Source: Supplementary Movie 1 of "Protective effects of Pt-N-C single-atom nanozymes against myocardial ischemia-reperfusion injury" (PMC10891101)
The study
The authors made a nanozyme of single platinum atoms on nitrogen-doped graphene quantum dots (PtsaN-C), which is meant to remove reactive oxygen species. They test it on heart muscle cells exposed to oxygen-glucose deprivation followed by reoxygenation (OGD/R, a culture model of ischemia/reperfusion) and in mice.

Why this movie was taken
It is the unstimulated control in a set of four movies of primary neonatal rat cardiomyocytes (NRCMs); the other three are nanozyme alone, OGD/R, and OGD/R plus nanozyme. The cells here had neither OGD/R nor nanozyme. They were isolated from ventricles of 1 to 3 day old Sprague-Dawley rats, plated on gelatin-coated plates and cultured 24-48 h or more with BrdU. Single panel, greyscale, apparently transmitted light (the authors mention a confocal microscope), with no fluorescent marker. 25 frames; frame interval, total duration and scale are not given, and no clock or scale bar is visible in the frames supplied. Individual cell types are not labelled.

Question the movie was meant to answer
What contractile activity, if any, do untreated cells show, which cells show it, and how large is it?

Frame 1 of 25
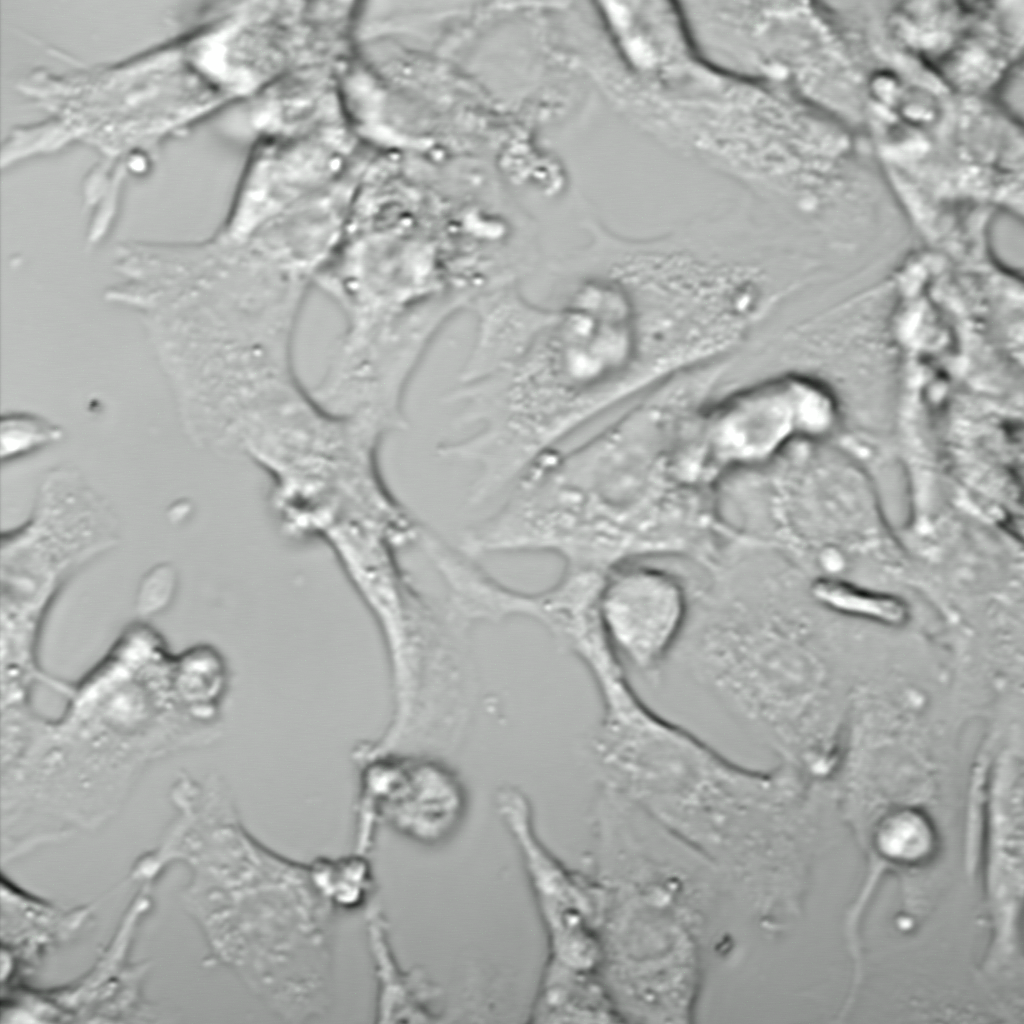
This is a sparse culture of ventricular cells from newborn rats, the untreated baseline against which OGD/R and the nanozyme will be judged. In other work, neonatal cardiomyocytes in culture beat spontaneously: a membrane depolarization lets calcium in, the sarcoplasmic reticulum releases more, myofibrils shorten, and calcium is pumped away so the cell relaxes. Gap junctions can pass the impulse between touching cells. BrdU holds back dividing fibroblasts but rarely removes them all, so some of the flat cells are probably non-muscle, and shape alone cannot separate the types.

The cells are attached and well spread, with granular cytoplasm, probably rich in mitochondria and other organelles, and some discernible nuclei. They form an incomplete network: the thick cluster in the upper part of the close-up joins its neighbours through tapering bridges, whose smoothly curved free edges suggest standing tension between adhesion points. Several rounded bodies are probably poorly attached or dying cells, which are common after isolation.

A single frame cannot show beating. Contraction should appear as granules and edges pulled inward and then returning, repeatedly. The bridges matter here, because a beating cell could drag a passive neighbour. Without a frame interval, no beat rate can be given.

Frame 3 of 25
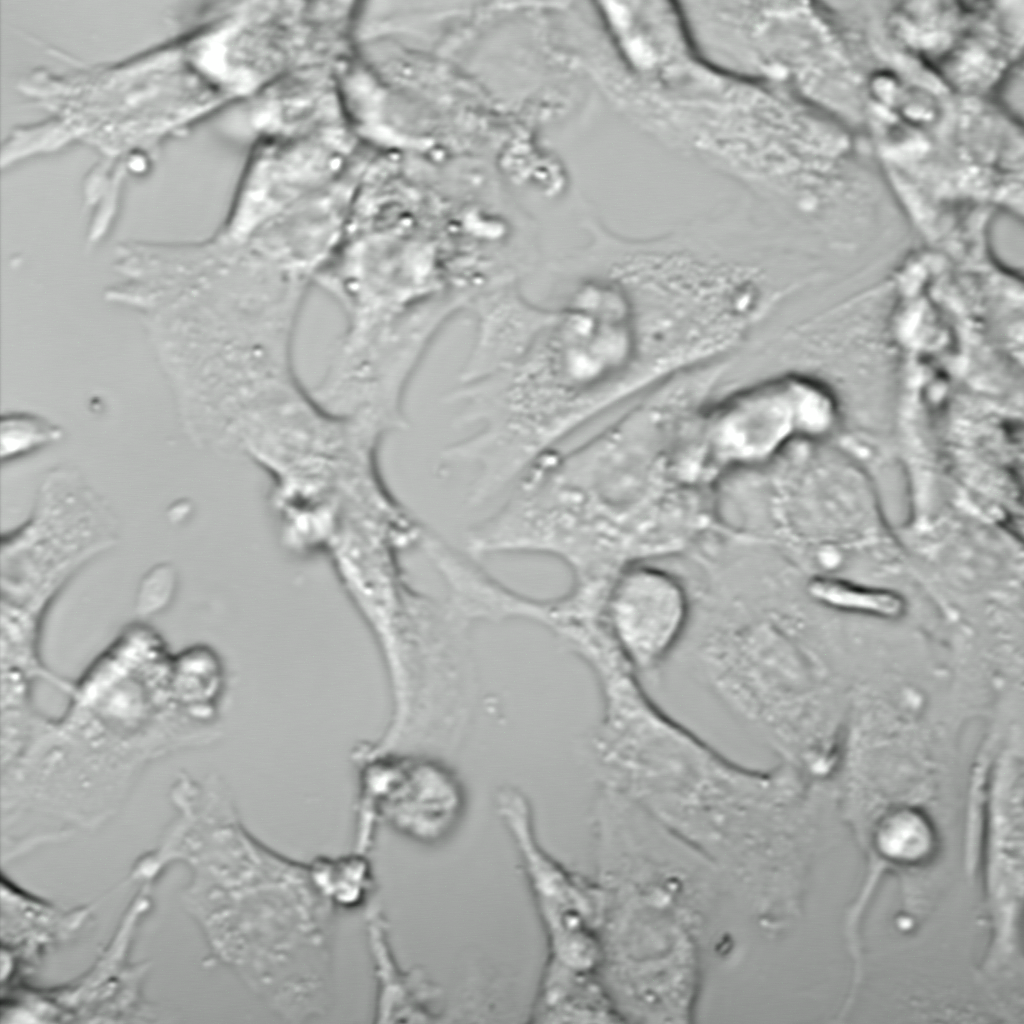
The culture begins a contraction part-way through frame 3, and the broad, flat granular cell is its clearest participant. Almost nothing moves up to frame 2. Then the bridge beside the rounded body shifts toward the broad cell, widening the opening above it, while the rod-shaped body on the cell's far side and its nuclear region move the opposite way. Converging movements point to force generated there, probably by myofibrils shortening after a calcium rise. The bridge moves farther than the nuclear region, so it may be contractile too, rather than only dragged.

The branching cell's arm buckles and a separate cell at the left border is displaced as well. All of them start moving at the same level, along one straight line across the field. The image is probably built line by line from the top, so this line marks when the beat began. Cells above it, including the upper cluster, were recorded before the beat, and their stillness does not show that they failed to contract. Simultaneous onset in cells with no visible contact suggests a shared impulse. Relaxation has not been seen.

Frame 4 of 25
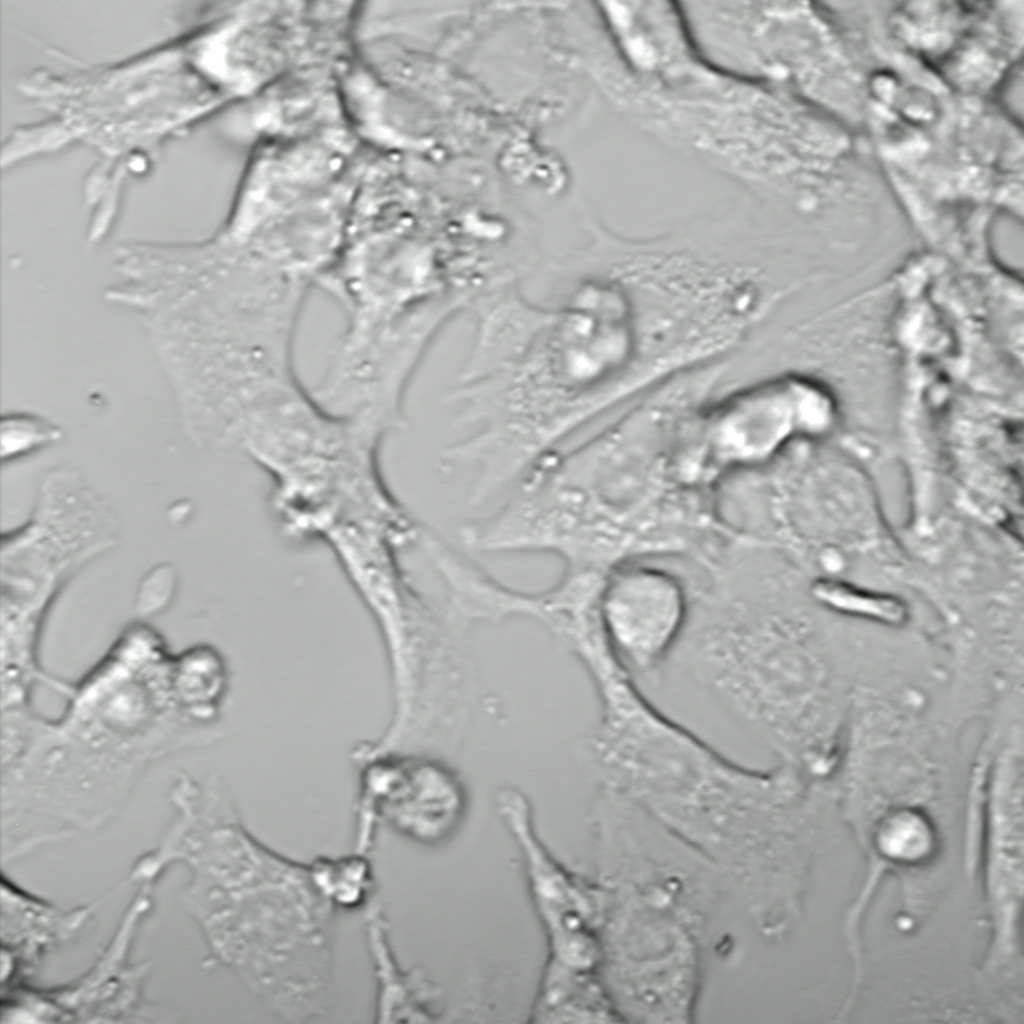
The broad, flat granular cell has relaxed, which turns the earlier contraction into a beat. The bridge and its rounded body swing back, narrowing the opening above, and the rod-shaped body returns the opposite way. Recoil within less than a frame step fits calcium being pumped back into the sarcoplasmic reticulum and exported, so that cross-bridges detach and stretched attachments pull the cell long again. The bridge returns by about one-eighth of the rounded body's width, while the far end of the dark edge below stays nearly anchored. A small offset remains, so relaxation has a slow tail.

The upper cluster and the dense strand along the right are now slightly displaced from their frame 2 positions. They were recorded before the beat began in frame 3, so they probably contracted with the rest and are caught here in late relaxation.

The middle of the dark edge below the bridge is still shifted, and the head of the lower spindle-shaped cell moves by a similar small amount. These parts may be twitching locally after the shared beat.

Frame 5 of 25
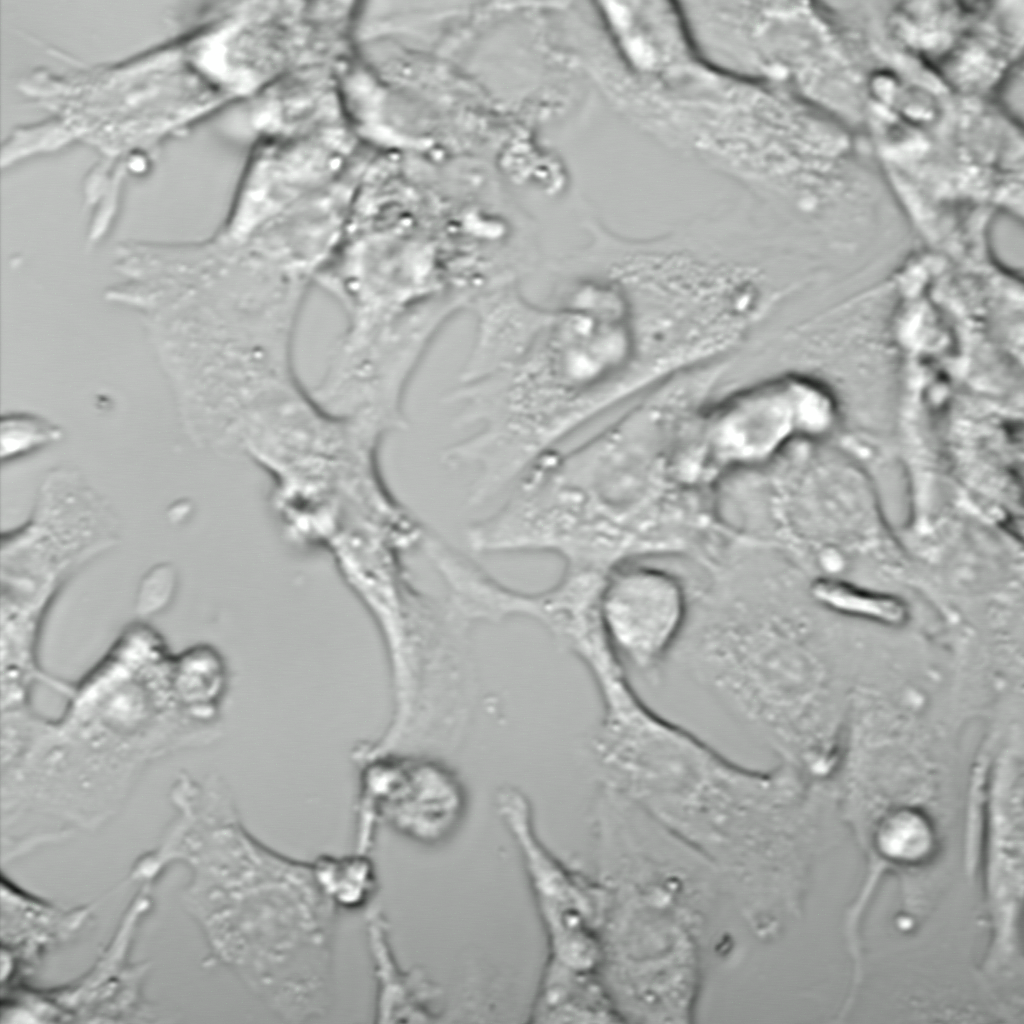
The branching cell now twitches locally while the broad, flat granular cell rests. The granules in the upper part of its arm are pulled down the arm, its outer border buckles and the small clump on its inner side moves with them, while the large clump's dark centre, the bridge and the lower arm hardly move. The arm had already straightened at frame 4, so this is a fresh shortening and not late recoil. It takes much the same shape as in the shared beat at frame 3, which suggests the same myofibrils acting without the rest of the culture. A spontaneous local calcium release is one possible cause, but calcium was not recorded.

The bridge, its rounded body and the rod-shaped body stay close to where they returned at frame 4, with only a slight residual offset, so the broad cell is nearly fully relaxed.

The small blebbed cluster at the edge of the lower polygonal cell also shifts slightly, while the large rounded body nearby stays put. A tug from an attached process or passive swaying could both explain this, so it is not evidence that the polygonal cell beats.

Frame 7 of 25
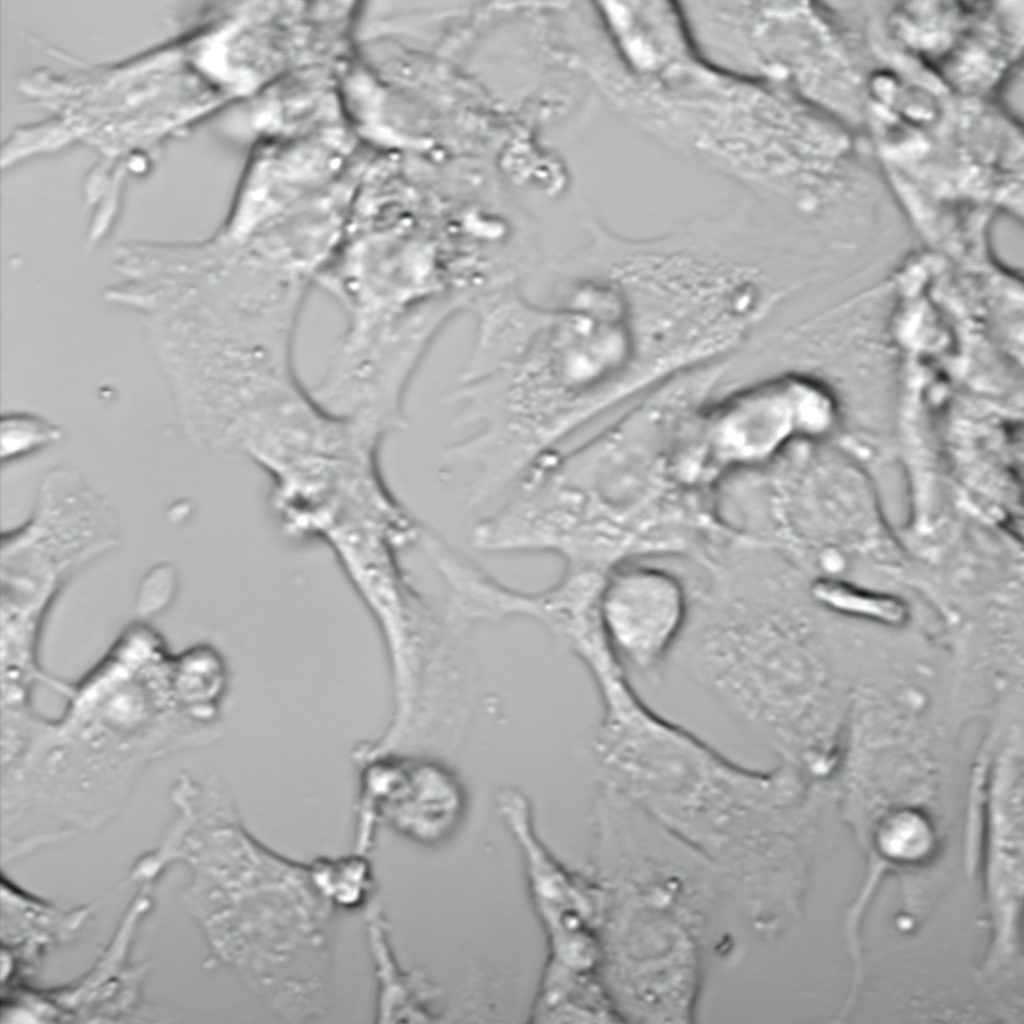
The local twitches reverse and another one appears elsewhere, with the broad, flat granular cell still at rest. The branching cell's arm straightens again at frame 6, so its shortening at frame 5 is now a completed local twitch. At frame 7 the head of the lower spindle-shaped cell moves along its long axis toward the cell body, almost as far as it did at frame 4, while its nuclear region barely moves. This looks like shortening of the tapered process by myofibrils within it, and its return is still to be seen.

The small blebbed cluster at the edge of the polygonal cell is already back in place by frame 6, while the polygonal cell's interior and the large rounded body hardly move. The quick return fits an elastic tether, whether it was tugged or swayed.

The bridge, its rounded body and the rod-shaped body keep their relaxed positions, and the small offsets left after the shared beat continue to fade. The culture thus shows a rare shared beat and, in between, brief twitches confined to single cells or parts of them.

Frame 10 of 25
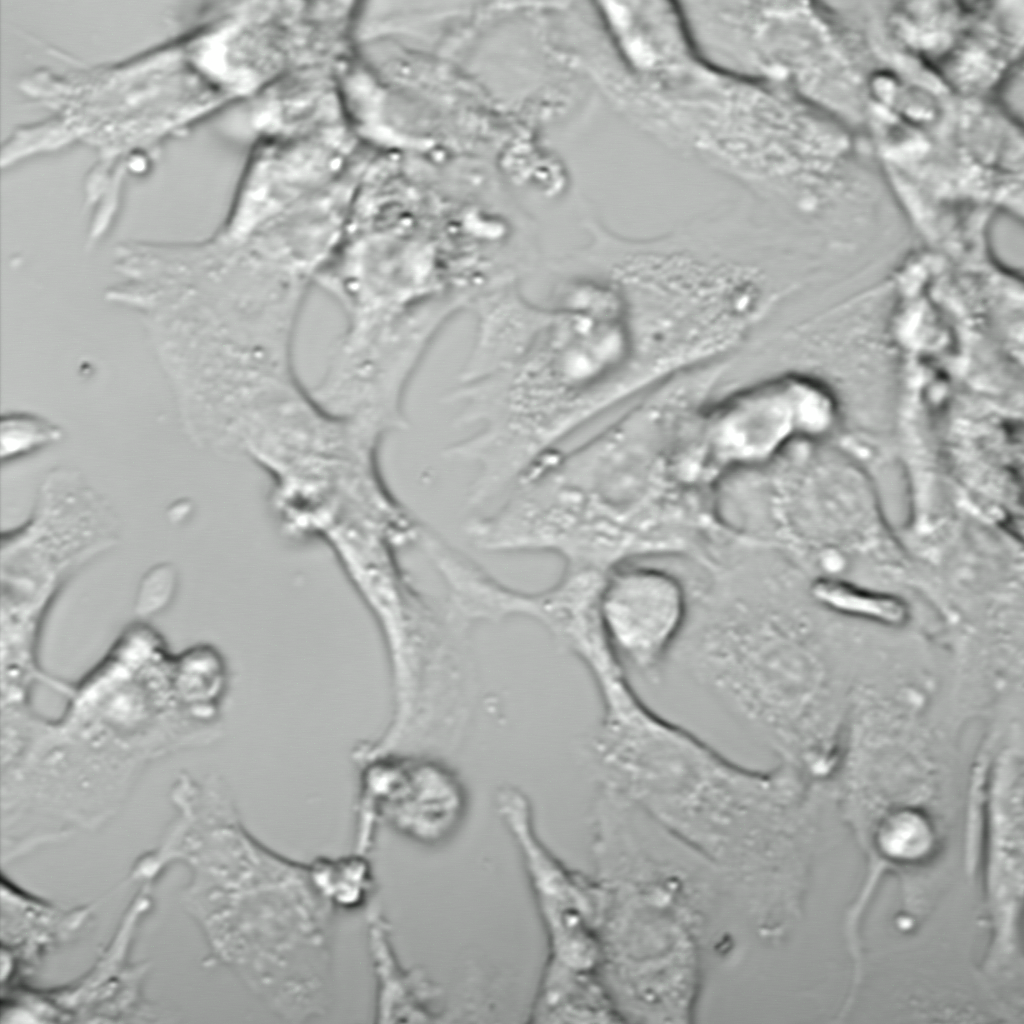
Most of the culture rests, and the slow tail of relaxation from the shared beat is still running down. The broad, flat granular cell's bridge, rounded body and rod-shaped body hold their relaxed positions, and the right-hand strand creeps the last small distance toward where it lay before the beat. Probably cytosolic calcium is low and adhesion tension and passive elasticity restore cell length.

The lower spindle-shaped cell's head is back in place by frame 8, completing the local twitch seen at frame 7. At frame 10 the narrow cell process below the blebbed cluster shifts lengthwise toward it, while its neighbours stay still. This may be another local shortening, but needs a return to count as one.

The granules along the slanting edge of the cell above the bridge wander by small amounts that do not form a contraction and return, and the cell around them stays still. They give no support for a beat in that cell.

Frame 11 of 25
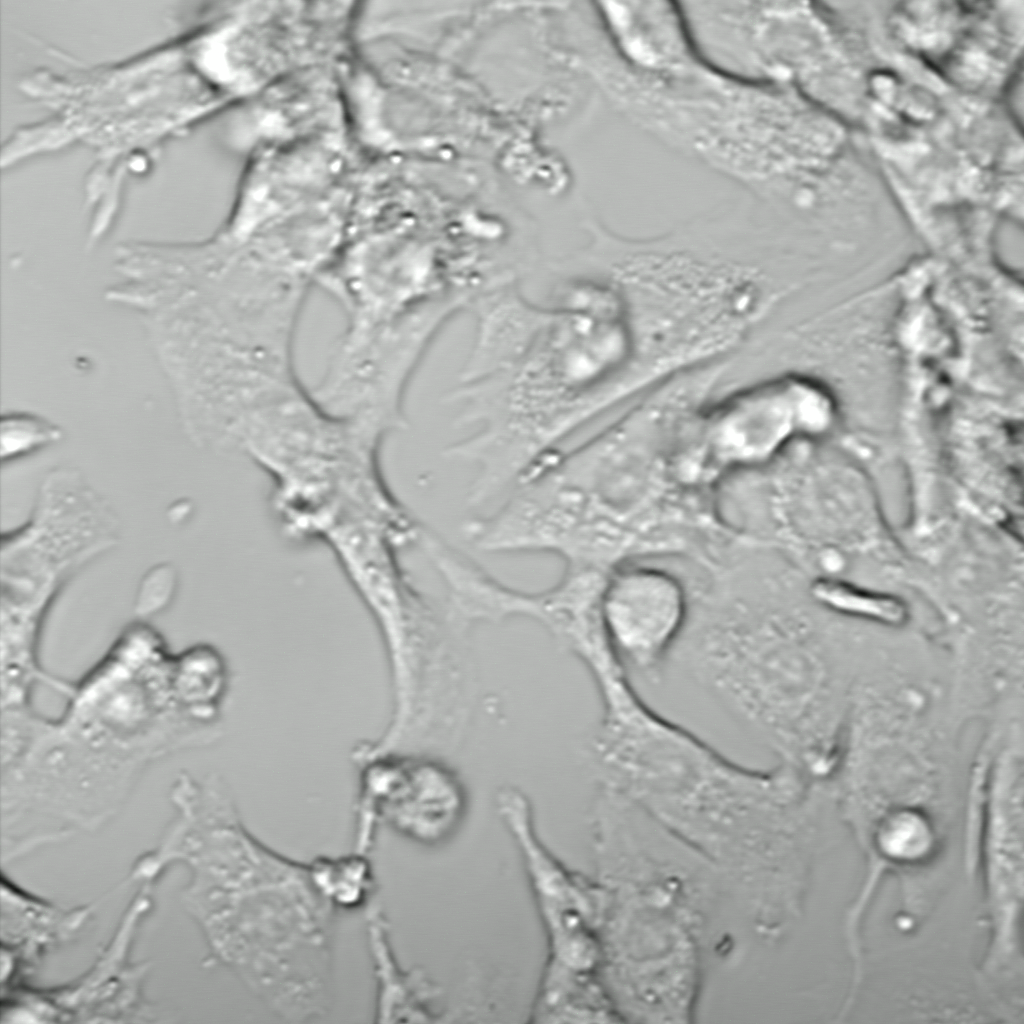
The culture beats again, this time caught in its upper cells. The upper cluster, the granular cell in the upper right and the dense strand along the right all start moving at the same level, near the top of the field. The refractile granule on the cluster's edge moves outward by about half its width, one to its left dips, and the upper-right cell's outer end and the small body at its lower edge draw inward. Uneven, partly converging movement fits myofibrils shortening in several cells after a shared depolarization.

The image is probably built line by line from the top, so lower cells were recorded later, as the twitch faded. The bridge beside the broad, flat granular cell is displaced in the same direction as at frame 3 but only about a tenth as far, and the left-border cell shows a similar faint version of its earlier movement. Both therefore probably took part and are seen late in relaxation. This is the second shared beat, about seven and a half frame intervals after the first.

The process below the blebbed cluster has moved back, so its shift at frame 10 was probably a local twitch.

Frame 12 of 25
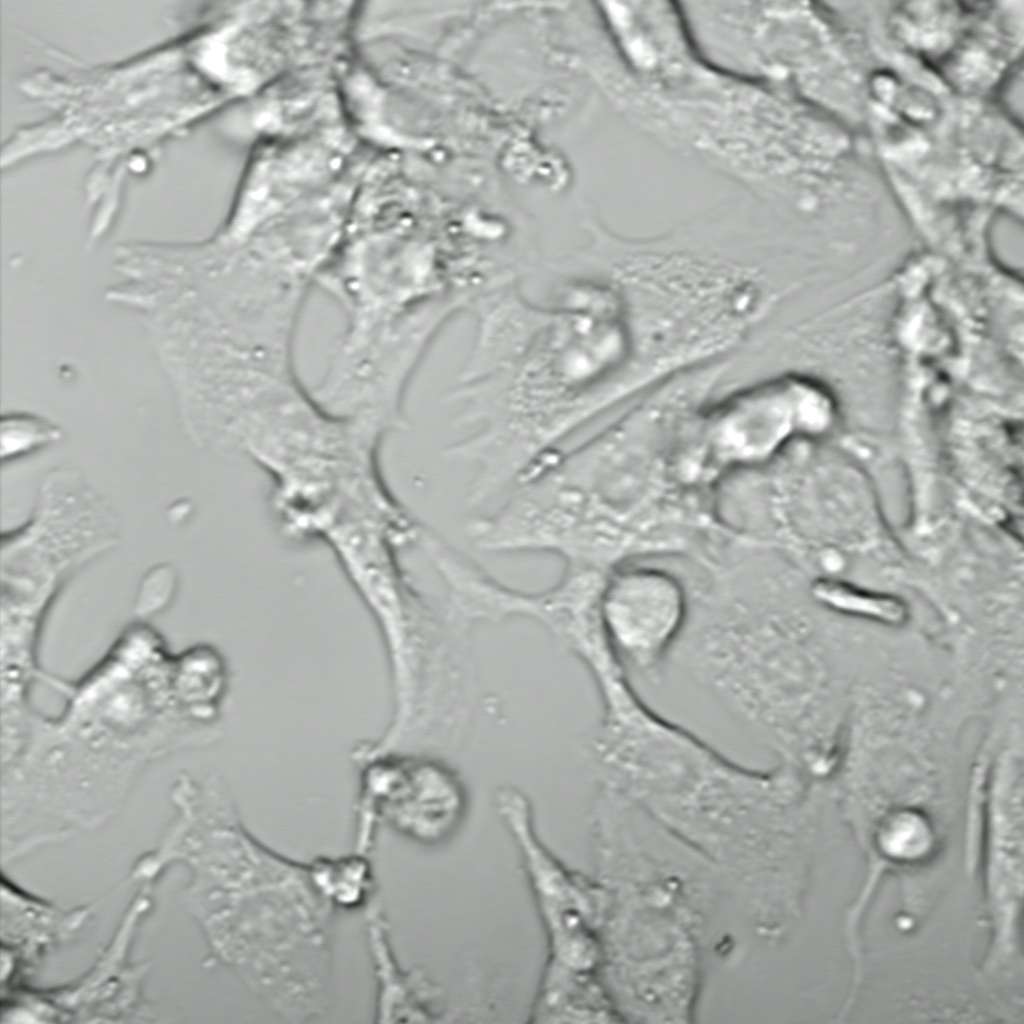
The upper cluster and upper-right granular cell now relax, completing the beat of frame 11. The cluster's edge granule moves back inward by about half its width, the one to its left rises, and the upper-right cell's outer end extends again. Most of the recoil fits within one frame step, as it did for the broad cell, consistent with calcium removal releasing the cross-bridges.

A small offset persists. The right-hand strand and parts of the cluster rest slightly away from their frame 10 positions, in nearly the same pattern they showed at frame 4. The same after-effect in the same cells supports the reading that they also took part in the first beat, although its onset was recorded lower in the field. The bridge beside the broad, flat granular cell likewise returns further toward its resting place. The slow tail could reflect residual cross-bridge tension or viscoelastic recoil.

The cell at the left border shifts slightly on its own, probably a weak local twitch. Common timing in widely spaced cells favours a shared impulse, possibly through cells outside the field, over a pull between neighbours.

